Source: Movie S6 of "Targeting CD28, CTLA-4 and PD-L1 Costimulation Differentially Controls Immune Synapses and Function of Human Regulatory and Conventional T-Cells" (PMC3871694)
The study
The authors film human T cell clones, effector (Teff) or regulatory (Treg), meeting antigen-presenting cells (APCs) in vitro. They add blocking antibodies against costimulatory molecules and measure contacts, movement and calcium.

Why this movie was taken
It is the double-blockade condition for Tregs, to compare with untreated Tregs (Movie S4) and Tregs with the CD28 antagonist alone (Movie S5). Cells of an alloreactive human Treg clone, loaded with the calcium probe Fura-2 AM, are mixed with unstained allogeneic human EBV-transformed B lymphoblastoid cells (the APCs) on poly-L-lysine-coated chambers at 37°C, with FR104 (anti-CD28) and 147.1 (anti-CTLA-4), 10 µg/ml each. Bright-field and fluorescence are overlaid: Tregs are green when calcium is low and turn red when it rises; APCs have no colour. One image every 15 s, stated to cover 25 min; this file has about 61 distinct frames, so its exact span is unsure. No clock or scale bar is visible in the two frames checked.

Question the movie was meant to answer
With CD28 and CTLA-4 both blocked, how do Tregs move, how long do they stay in contact with APCs, and does their calcium change?

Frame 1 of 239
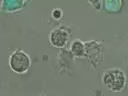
The system is a regulatory T cell deciding whether to keep moving or stop on an antigen-presenting cell. When a Treg's T cell receptor recognises allogeneic MHC on a B lymphoblastoid cell, signalling through PLCγ and IP3 normally empties calcium stores and opens plasma-membrane calcium channels. That rise, together with integrin adhesion, helps arrest the cell and build a synapse. CD28 and CTLA-4 compete for the same APC ligands, CD80 and CD86. In conventional T cells, CTLA-4 has been reported to counter the stop signal and keep cells motile (PMC6277866); mouse Tregs, by contrast, were reported to slow on antigen independently of CTLA-4, and the role of CD28 in their stopping is disputed (PMC4740375). FR104 blocks CD28 while leaving CTLA-4 free to engage its ligands; adding 147.1 removes that input too, so this condition asks whether CTLA-4 shapes Treg contact when CD28 is silent.

At the start, the Fura-2 signal of the two Tregs in view, both cut off by the upper edge, reports low calcium. The unstained cells are presumably APCs, some smooth and round, others granular or ruffled, and a small, dense body may be a dying cell or debris. The central APC cluster has no Treg attached. Unlabelled material lies beside the Treg on the right, but a contact cannot be judged there. One frame says nothing yet about motility.

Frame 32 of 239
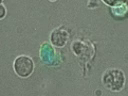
The left-hand Treg is scanning an APC without being arrested by it. It crawls in compact and rounded, then polarises as it reaches the granular APC, spreading one thin protrusion past its top and another down its flank. The lower protrusion wins: the cell body follows it along the APC surface, and the Treg now sits below, barely touching, with a new lamella reaching on. Actin-driven protrusion with weak, renewable integrin adhesion probably lets it slide. Contact has lasted roughly a minute, if each image is 15 s. Fura-2 still reports low calcium throughout, so no strong TCR-triggered rise is visible, though one missed between images can't be excluded.

The right-hand Treg gains a partner: after about three images a large unstained cell comes into view from above and meets it. The Treg stays rounded against that cell's edge, the two outlines clearly separate and the partner much the larger. Its calcium also stays low, so about a minute of contact brings no visible response.

Part of the central cluster is also a motile unstained cell, probably an APC, repeatedly remodelling a broad lamella.

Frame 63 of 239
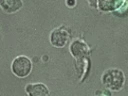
The left-hand Treg breaks its contact and resumes searching: with CD28 and CTLA-4 both blocked, this encounter did not arrest it. It leaves the granular APC within an image or two, so the contact was brief. It then crawls more than three cell widths in about two minutes, if images are 15 s apart, passing close to the ruffling central cell without a clear attachment. It alternates between rounding up and pushing out a narrow protrusion, probably actin-driven exploration. One such process reaches toward the lower granular APC, and the Treg's visible edge now lies beneath that cell; whether they touch is unclear. Fura-2 still reports low calcium.

The right-hand Treg behaves differently, staying against its large unstained partner even as the pair shifts, also at low calcium. Adhesion can probably hold that pair without a sustained calcium rise.

The central unstained cell folds its lamella into a long ruffle, and other unstained cells enter, so APC movement may also shape encounters.

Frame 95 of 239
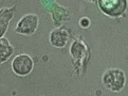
The Tregs keep sampling APCs in different ways under double blockade. The Treg at the lower granular APC is gone from view an image or two later, so any touch there did not arrest it.

About a minute later a Treg, probably a different cell because its total Fura-2 signal is only about half as strong, enters above the central granular APC. Its narrow front appears to reach that APC's rim, then within one image lifts back and spreads into thin fingers close by, so the touch is very brief. The front looks dimmer than the compact body probably because it is thin and holds less Fura-2. A faint high-calcium tint at its edge as it enters is more likely movement between exposures than a calcium rise.

The right-hand Treg has now been with its large partner for about five minutes, if images are 15 s apart. Over several images its signal overlaps the partner's flank more and more, then lies within the partner's outline: it has probably crawled over or under, though the pair may also have rolled. Association therefore need not mean a fixed synapse. Its Fura-2 ratio has drifted slightly upward within the low-calcium range since they met; this could be a small baseline change or a dye effect, and is far from a calcium spike.

The central motile unstained cell draws its long ruffle in and remodels its protrusions without travelling far.

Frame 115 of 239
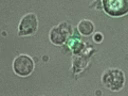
The Treg that entered from above bypasses the granular APC and engages the neighbouring motile unstained cell, still without a visible calcium rise. It first swings sideways and stretches, then turns and pushes a thin front onto that cell. Over the next two or three images (30-45 s, if 15 s apart), its body follows, shortens and comes to overlap the partner. Fura-2 looks brighter at its peak but the cell's total signal hardly changes and stays in the low-calcium state, so compaction of the cytoplasm explains the brightening.

A smooth round cell trails at the Treg's rear and travels with it. The rear uropod is probably sticky enough to tow a cell, so contact can coexist with migration. The small dense body, which was already drifting, jumps about twice its own diameter as the Treg turns past it.

Beside the new contact, the granular APC raises a ruffle. The right-hand low-calcium signal still lies within the large outline; the same Treg and partner were clearly separate cells earlier, so it is best read as the Treg lying over or under its partner.

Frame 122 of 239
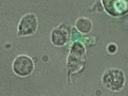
The Treg holds its contact with the motile unstained cell but does not settle into a compact, stable synapse. Over about two images (30 s, if 15 s apart), its body flattens from a bright, rounded mass overlapping the partner into a thin cap across the partner's near end, wedged between the granular APC and the smooth round cell. A broad lobe then spreads sideways into open space, probably an actin-driven lamella, so the Treg is still exploring while attached. Its Fura-2 dims as it spreads, which supports cytoplasmic thickness as the cause of the earlier brightening. A tiny high-calcium fleck in the lobe is more likely movement between exposures; no cell-wide rise is visible.

The partner reshapes too: it loses its bulky ruffle, becomes a smooth elongated body and lengthens a tail away from the Treg, so both cells' motility probably strains the contact.

The right-hand low-calcium signal now sits to one side of its outline, beside unlabelled granular material, which again favours a Treg overlapping a partner.

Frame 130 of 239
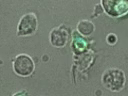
The Treg gives up its sideways exploration and pulls itself together on the motile unstained cell, so this contact persists while its shape keeps changing. Over about two images (30 s, if 15 s apart), the open lobe first draws back into a broad band across the partner's near end. The Treg then rounds into a compact body pressed onto that end, with a narrow rear still reaching to the smooth round cell. Actomyosin contraction probably retracts the lobe, leaving only small processes at its former site. Fura-2 brightens around a dim centre, but the cell remains in its low-calcium state. Thicker cytoplasm probably explains the brightening, and the dim centre could be the nucleus or overlap with the partner.

The partner shortens, ruffles along its flank and spreads a thin lamella beside its retained tail, so it too is remodelling rather than being passively held.

Another low-calcium Treg enters at the lower edge, and a small unlabelled cell or protrusion with a ruffled edge becomes clearer beside the right-hand pair.

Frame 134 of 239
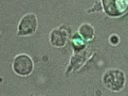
The Treg reaches for the smooth round cell it has been towing while staying seated on the motile unstained cell. Within about one image (15 s, if that interval holds), the Treg retracts the narrow rear beside the round cell and shortens into a compact body. It also pushes a thin process beneath that cell, hugging its underside. The round cell now sits closer, probably drawn in by adhesion and actomyosin contraction, so the former rear contact may be becoming an exploratory one.

The motile partner still meets the Treg's base, but it flattens away from it, swings its tail and straightens its ruffle into a long fold. The original contact therefore looks narrower, though not clearly broken. Fura-2 stays in its low-calcium state, brightest in the thick body, so touching two cells at once brings no visible calcium rise.

The lower-edge Treg has already left view. In the right-hand pair, the low-calcium signal shifts again within the outline, and the small unlabelled neighbour extends its process outward.

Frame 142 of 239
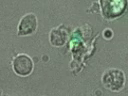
The Treg keeps hold of the motile unstained cell and lets its reach toward the round cell lapse. First it fans out beneath the round cell with fine, filopodia-like extensions, while its base broadens into a flat interface across the partner's near end. Within about one image (15 s, if that interval holds), it withdraws the fan and becomes a tall wedge, its brightest part pressed low on the partner's flank. Fura-2 still reports low calcium, so even this broad contact brings no visible rise.

The round cell abruptly loses its smooth, refractile rim and becomes a faint, granular disc of much the same size. Flattening or a change in height could do this; it may also have lysed, but nothing here shows that, or that the Treg caused it.

The partner pulls its tail into a lobed, rounded end and throws a long, thin process past the round cell, probably repolarising while attached.

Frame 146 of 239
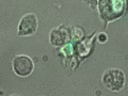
The Treg slides off the end of the motile unstained cell and along its flank, so the broad interface lasted only an image or two. Within one image (about 15 s, if that interval holds), its body moves into the gap beneath the granular APC and becomes compact and angular. It still touches or lies very close to its partner. A thin, dim strand now runs back to the formerly round cell, which has shifted the same way, up against the granular APC. This again fits towing by an adhesive uropod. That cell also shows a defined outline again, making lysis less likely than a change in shape or focus. Fura-2 still reports low calcium.

The partner moves too: its bulk swells and ruffles at the base of its long process while a narrow tail stays near the Treg, so both cells' reshaping probably contributes to the shift.

In the right-hand pair, a thin process now extends toward the small dense body, and the low-calcium signal is confined to one sharply bounded side, as expected of a Treg overlapping a larger cell.

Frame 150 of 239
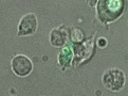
The Treg stays with the motile unstained cell, but again by changing shape. Within one image (15 s, if that interval holds), it goes from compact and angular to a smooth, elongated body lying side by side with its partner, reaching into the space where the partner's narrow tail had been. Forward flow of cytoplasm into a new front probably drives this. A thin labelled strand still leads back toward the small round cell, whose outline is now clearly circular, making lysis less likely still. Fura-2 remains in its low-calcium state and dims as the body lengthens, so this long interface brings no visible rise.

The partner pulls in its tail and broadens into a lamella, its long process fading, so its repolarisation does not break the contact.

In the right-hand pair, the process retracts to a short spur. The bright signal is now a compact, rounded patch inside the much larger outline, so the Treg probably sits rounded over or under its partner; the fainter signal around it may be out-of-focus light or a thin spread edge.

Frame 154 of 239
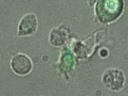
The Treg and the motile unstained cell now pull in different directions, so the long side-by-side interface is giving way to a narrower contact. Within one image (15 s, if that interval holds), the Treg pushes its far end away from the cluster as a ragged front with fine fringes and one longer spike, probably actin-driven. Its rear narrows into the gap beneath the granular APC. Fura-2 is concentrated in a central patch, probably the thickest part of the body, and remains low-calcium, so loosening the contact brings no visible change.

The partner throws a broad, thin, ruffled lamella the opposite way, toward the right-hand pair. The small dense body shifts by about its own diameter; it has made similar steps with no cell touching it, so drift explains this as well as a push from the lamella.

The small round cell loses its circular outline, leaving only bright, folded material at the Treg's rear. It may have been dragged into the gap and deformed; its earlier reappearance argues against assuming lysis.

The right-hand pair keeps its low-calcium signal.

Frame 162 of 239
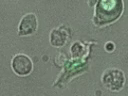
The Treg renews its grip on the motile unstained cell instead of pulling away, so the loosening was temporary. Over about two images (30 s, if 15 s apart), the Treg draws out of the gap beneath the granular APC and gathers its body under the partner. It ends as a broad band across the partner's base, while its opposite side spreads a thin, pointed sheet into open space. Fura-2 is concentrated in the band and nearly absent from the sheet, as expected of a thin lamella, and it still reports low calcium. The Treg is probably adhering at one face while actin keeps exploring at the other.

The partner rounds its body and collapses its broad lamella into a narrow, ruffled stalk.

The small round cell's faint outline returns beside the Treg, having moved the same way past the granular APC; this again argues against lysis and fits towing. In the right-hand pair, the outline draws out into a blunt tip, still at low calcium.

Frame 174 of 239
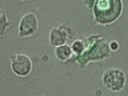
The Treg swings around the motile unstained cell and reverses polarity, crawling over its partner rather than settling on one face. Over about three images (45 s, if 15 s apart), the Treg shortens and then loses its pointed sheet. It shifts its labelled body from the partner's base to its flank and opens a broad, ragged fan on the far side. The fan reaches close to the small dense body. Actin growth at the new front and contraction of the old one probably drive the turn. Fura-2 spreads and dims with the thinning cell but still reports low calcium.

The partner loses its ruffled stalk and rounds up, though part of it may lie under the Treg. The small round cell regains a sharp outline against the granular APC, no longer clearly held by the Treg. Pale folded material still lies between them, so complete release is uncertain.

In the right-hand pair, the blunt tip rounds off after briefly showing fine processes. Its low-calcium signal now reaches one side of the partner and a little beyond its outline, so the Treg may be starting to move across it.

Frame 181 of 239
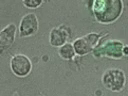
The Treg is leaving the motile unstained cell, having crawled over it for nearly five minutes, if images are 15 s apart, without a visible calcium rise. Over two images (about 30 s), it first turns its ragged fan into a broad front leading away. It then pulls its rear off the partner's flank and lengthens, so the long interface shrinks to a narrow rear tip touching or nearly touching the partner's end. Actin growth at the front and contraction at the rear probably drive this, with adhesion weak enough to peel. Fura-2 still reports low calcium; small high-calcium tints at the moving edge are more likely movement between exposures.

The uncovered partner is elongated and intact, with thin processes at its free end. The small round cell now abuts this partner, so the Treg no longer tows it. Fine unlabelled fibres fan out near where the Treg's rear lay, perhaps retraction fibres or the round cell's own filopodia.

The Treg's front now meets the small dense body. The right-hand pair stays together at low calcium.

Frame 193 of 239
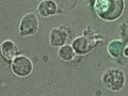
The Treg completes its detachment from the motile unstained cell: with CD28 and CTLA-4 both blocked, even several minutes of changing contact ended in release. Over about three images (45 s, if 15 s apart), it stretches past the small dense body with its rear still close to the partner. The rear then pulls free, opening a clear gap, and the visible body shortens and rounds beside the dense body. Actomyosin contraction probably retracts the rear once adhesion gives way. Fura-2 stays in its low-calcium state, so release brings no visible calcium change.

The partner replaces its smooth fold with a tuft of fine processes at the freed end, so it remains active. The fibres by the small round cell keep remodelling into a short fringe, favouring live protrusions over the Treg's retraction fibres.

Elsewhere, an unstained cell rounds and reaches a smooth neighbour along a thin link, showing that unstained cells also form contacts. The right-hand pair stays at low calcium.

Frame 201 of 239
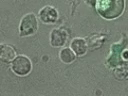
The Treg moves straight from one APC to the next: having released the motile unstained cell, it repolarises toward the large granular cell beyond the small dense body, a likely APC. Over two images (about 30 s, if 15 s apart), it first lengthens and sends a thin, dim front toward that cell. Its body then spreads into an angular, fringed shape whose edge meets or overlaps it. Actin-driven protrusion probably leads, with cytoplasm flowing in behind. Fura-2 still reports low calcium, so first touch brings no visible rise.

The granular cell had stayed in place for some 12 minutes; in the single image in which the Treg reaches it, it shifts by roughly half its diameter and loses its crisp, rounded rim. The timing suggests that the Treg's front displaces it, by pulling or pushing, but it could have begun to crawl on its own.

The former partner gathers into a rounded body with a thin, folded lamella, and its boundary with the small round cell becomes broad and straight, so these unstained cells adhere more closely after the Treg leaves. The round cell's fringe fades. Another granular unstained cell crawls toward the cluster, while the right-hand pair stays at low calcium.

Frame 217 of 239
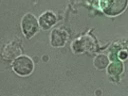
The Treg's touch on the granular cell ends within two or three images (30-45 s, if 15 s apart) as that cell leaves view, so the field edge hides which of the two let go; the Treg itself goes on reshaping. It lengthens past the dense body, then narrows at the waist, with a dim, rounded leading lobe bearing fine processes and a smaller, brighter lobe still beside the dense body. Cortical actomyosin probably squeezes cytoplasm forward past a sticky rear. The dim, granular front and brighter rear repeat the arrangement this Treg showed when it first entered, which supports one polarised cell. Fura-2 is still mainly low-calcium; a faint warm tint in the leading lobe is too weak to call a rise.

The former partner now drives re-encounter: it spreads, ruffles and extends a thin process to or near the Treg's rear. The small round cell leaves that partner and travels to the Treg's waist, perhaps recoiling on an unseen membrane tether. It fades and sharpens again on the way, further evidence against lysis.

In the right-hand pair, low-calcium signal spreads outside the large outline, as the Treg crawls off its partner's face.

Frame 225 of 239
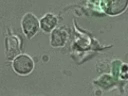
The Treg slips out of the former partner's reach, so the re-encounter begun by that unstained cell does not hold it. Over about two images (30 s, if 15 s apart), its upper, fringed end withdraws and its strongest Fura-2 signal gathers into a short, smooth column, probably through actomyosin contraction. The small dense body moves the same way, as if stuck to it, and a second dense body appears alongside.

The Treg's leading lobe flattens, turns granular and sends a point sideways. It holds much less Fura-2 than the column, but still more than unlabelled cells, and it has been continuous with the Treg since it was extended. It is therefore probably a thinning, repolarising front, although a separate, weakly labelled cell touching the Treg remains possible. No clear calcium rise is visible.

The former partner throws out a broad folded lamella and long processes, none now reaching the column. The small round cell again fades to a granular outline, as it has reversibly before. The right-hand pair stays together at low calcium.

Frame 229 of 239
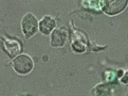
The Treg contracts again while its dim, granular lobe moves on ahead of it. Within one image (15 s, if that interval holds), the smooth column shortens into a compact body against the top of the lobe, which now spans a broad area cut off by the lower edge. The lobe has an outline of its own and could be a separate cell, but it still carries weak Fura-2 signal, so the Treg's own thin front remains the likelier reading. Cortical actomyosin probably drives the shortening, and the dense bodies follow. Fura-2 brightens as the cytoplasm thickens. Warm and cool tints lie side by side, which fits movement between exposures better than a calcium rise.

The former partner collapses its broad lamella and rounds up, keeping two narrow processes, neither reaching the Treg. The small round cell's granular outline is no longer visible, its fate unclear.

In the right-hand pair, low-calcium signal now lies mostly beside the clear, unlabelled large cell, so the Treg has crawled most of the way off its partner while still attached.

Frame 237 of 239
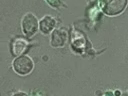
The right-hand Treg now pulls its body away from its large partner, so even the longest association in view, about 14 minutes if images are 15 s apart, is not a fixed arrest. Over two images (about 30 s), it first pushes out a short, ragged process, and then most of its labelled cytoplasm flows into a tapered body behind that fringed front. Only a small labelled patch still meets the partner, probably a rear adhesion that has yet to peel off. The front points toward the former partner of the other Treg, with faint membrane bridging much of the gap, but contact is unproven. Fura-2 still reports low calcium, so the brighter body probably reflects thicker cytoplasm.

The other Treg moves to the lower edge with one dense body beside it. Its dim lobe is no longer visible, drawn in or out of view. Low-calcium Tregs also appear at the upper and lower edges.

The former partner spreads a broad triangular lamella, then retracts it to a thin tail, still remodelling without a Treg attached.

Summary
A Treg's contact with an APC balances antigen-receptor signalling, which can raise calcium and help arrest it, against adhesion and motility, tuned by CD28 and CTLA-4. With both blocked, these Tregs kept sampling APCs while Fura-2 reported low calcium. Times assume 15 s per image: sibling films hold about 100 images for 25 min, this one 61, so it spans about 15 min.

In the first 4 min, one Treg touched a granular APC for about a minute, then crawled on. At about 5 min another Treg, probably a different cell because it carried about half the label, entered and by 7 min engaged a motile unstained cell. It spread, contracted and reversed polarity across that partner for nearly 5 min, with a small round cell in tow for part of that time, and detached by 12 min. It then touched another granular cell. The right-hand Treg met a large cell within the first minute, moved over or under it, and by about 15 min had drawn most of its body away. Actin-driven protrusion and actomyosin contraction probably power these changes.

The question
The movie answers this partly. The Tregs remained motile, and contacts ranged from under a minute to a minute (frames 16-32, 201-209) to nearly 5 min (107-185), with continual reshaping. The right-hand association lasted about 14 min (12-237), but the Treg shifted across its partner and was partly separating at the end. No image showed a calcium rise: the ratio signal stayed in the low range in all 61, apart from faint tints that fit movement between exposures. The right-hand Treg's ratio drifted slightly upward within that range. A brief rise between images could be missed. The same display does show rises elsewhere: in Movie S5 (CD28 antagonist alone) a Treg switched to high calcium on its APC for most of the film, and in Movie S4 (untreated) Tregs showed brief rises. These are single fields, so they cannot settle the cause. In the same group's averaged data, CD28 blockade lengthened Treg contacts from about 5 to 14 min, and blocking CTLA-4 as well raised velocity and abolished contacts (PMC3509022). The motile Treg fits that better than the right-hand pair does. Partner identity is presumed.

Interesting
1. The Treg appeared to tow a small round cell (frames 99-162), which later moved back to its side (205-225). An adhesive uropod could carry one cell while the front examines another. I am moderately sure of the joint movement, less of a tether. Membrane dyes, faster 3D imaging and LFA-1 or ICAM-1 blockade would test it.

2. APCs may move with, or because of, the contact. The motile unstained cell repeatedly repolarised and later extended a process to or near the departing Treg (frame 217). A granular cell that had stayed still for about 12 min shifted in the one image in which the Treg's front reached it (201). I am confident of these movements, but not of their cause. Labelled APCs, pretreated with a washed-out actin inhibitor, and traction or tension probes would test this.

3. The right-hand Treg shifted over its partner for minutes before most of its body pulled away (frames 56-237). This could be a moving synapse, or kinapse, without sustained calcium signalling; rolling could mimic it. I am moderately sure. 3D imaging of TCR and LFA-1 with ratiometric calcium, plus APCs lacking the recognised MHC, would distinguish these.

